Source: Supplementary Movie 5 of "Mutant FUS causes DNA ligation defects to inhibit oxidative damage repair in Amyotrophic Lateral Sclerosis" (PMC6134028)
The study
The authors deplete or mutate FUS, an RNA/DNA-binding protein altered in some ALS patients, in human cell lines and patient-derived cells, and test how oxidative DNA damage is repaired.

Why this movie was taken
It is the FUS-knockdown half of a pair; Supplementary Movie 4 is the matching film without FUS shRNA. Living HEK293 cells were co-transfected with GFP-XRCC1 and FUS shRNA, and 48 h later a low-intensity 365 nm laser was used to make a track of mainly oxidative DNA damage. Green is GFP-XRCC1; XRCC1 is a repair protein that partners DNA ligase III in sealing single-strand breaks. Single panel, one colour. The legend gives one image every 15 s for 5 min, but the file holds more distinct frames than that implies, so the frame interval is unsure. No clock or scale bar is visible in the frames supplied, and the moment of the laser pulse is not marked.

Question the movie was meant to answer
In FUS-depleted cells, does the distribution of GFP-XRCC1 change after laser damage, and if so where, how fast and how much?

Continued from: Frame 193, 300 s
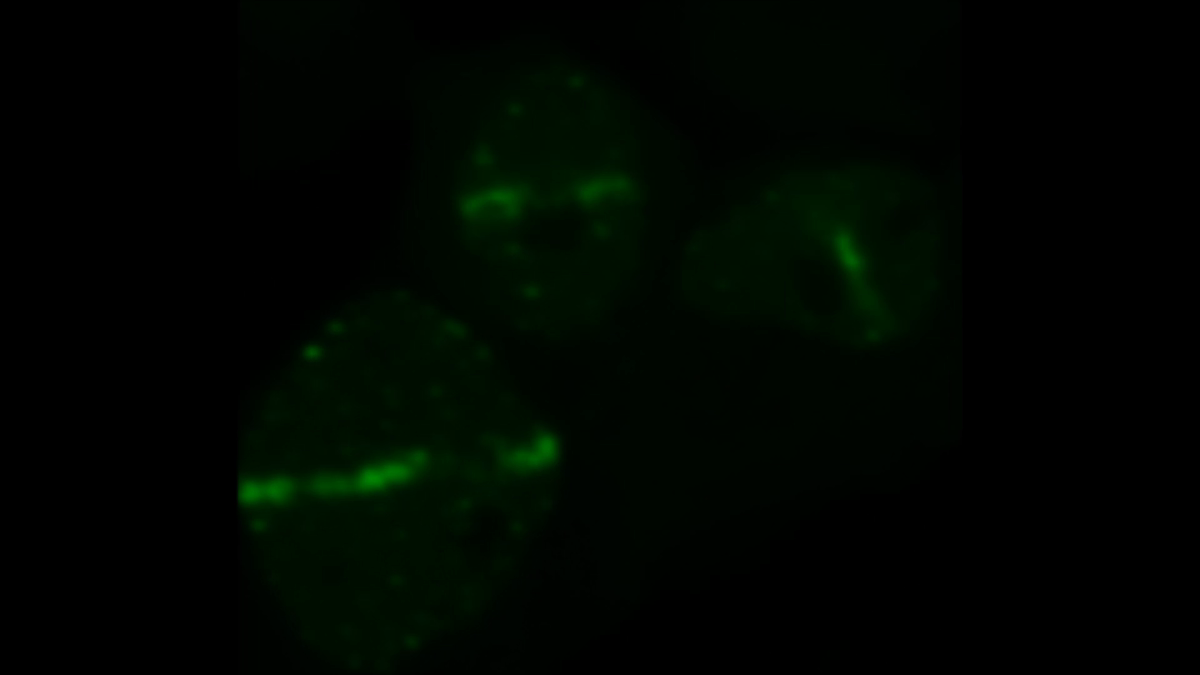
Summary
XRCC1 is a scaffold protein that, in other work, is captured at DNA breaks through PARP1-made poly(ADP-ribose) and brings in DNA ligase III. At 0 s, the three nuclei held diffuse GFP-XRCC1, sparse nucleoli and small foci, but no track. XRCC1 gathered on a line in the nucleus with two nucleoli from about 9 s, and on faint bands in the other two by 19 s. The first line was brightest near 38 s, then faded at both ends, probably through focus, because the nucleoplasm did not gain the lost signal and part of the line returned from about 159 s. The other two tracks rose more slowly. The largest nucleus's track was half loaded at about 56 s and levelled off near 140 s; the upper one's was half loaded at about 47 s and crept up until about 234 s. After an early drop in all three nuclei, total signal did not fall in the largest and upper nuclei, so capture explains most of their nucleoplasmic dimming. Tracks stayed narrow and uneven to 300 s without general clearance, and mostly turned with older foci, as expected if XRCC1 is held on chromatin. Sealing of breaks was not visible.

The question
Yes, the distribution changes. GFP-XRCC1 moves from a diffuse nucleoplasmic pool onto the damage tracks in all three nuclei; 0 s against 150 s shows this best. By the end, the average track stands above its nucleoplasm by about 2.5, 1.4 and 1.2 times the starting nucleoplasmic level, in the largest, upper and two-nucleoli nuclei.

In Supplementary Movie 4, without FUS shRNA, five irradiated nuclei already carry tracks at 9 s, reach their maximum by about 19–38 s and then decline slowly. Their peaks stand about 2.0 to 3.9 times the starting level above the nucleoplasm. At 38 s the FUS-depleted tracks reach only about 0.6 to 1.2. In these two films, FUS-depleted cells therefore load XRCC1 more slowly and mostly less strongly, without losing recruitment. This agrees with the reported role of FUS in recruiting XRCC1 and DNA ligase III (PMC6894127, PMC9093740). The comparison is limited: one field each, a starting nucleoplasm more than twice as bright in the control, unmarked pulses, display intensities and no knockdown measurement. The file holds 33 distinct images; at the legend's 15 s interval, every time here would be about 1.6 times longer.

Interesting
1. XRCC1 loads in segments, and the largest nucleus keeps a weak stretch from 56 to 300 s, where one spot brightens until about 141 s and fades after 197 s. Chromatin density or damage dose may vary along the line, and focus may affect the spot. The pattern is clear, its cause unsure. Co-imaging DNA, poly(ADP-ribose) and a damage marker would separate these.

2. The older rim foci in the largest nucleus mostly survive while the nucleoplasm dims. They may hold XRCC1 tightly, for example at ongoing repair, or be overexpression clusters. Persistence is fairly certain, identity is not. Photobleaching recovery, PARP inhibition and endogenously tagged XRCC1 would test this.

3. Nuclei turn and deform after irradiation. The upper nucleus turns by roughly 30°, mostly between 47 and 94 s, and its projected area shrinks; the nucleus with two nucleoli tapers on one side by 234 s; and the largest one's straight outer track segment is hooked by 300 s. Cell movement, laser stress or chromatin reorganisation could cause this, though tilt and image scaling may contribute, so I am moderately sure of deformation and unsure of cause. Three-dimensional imaging with a lamina marker, unirradiated neighbours and FUS-replete cells would help.

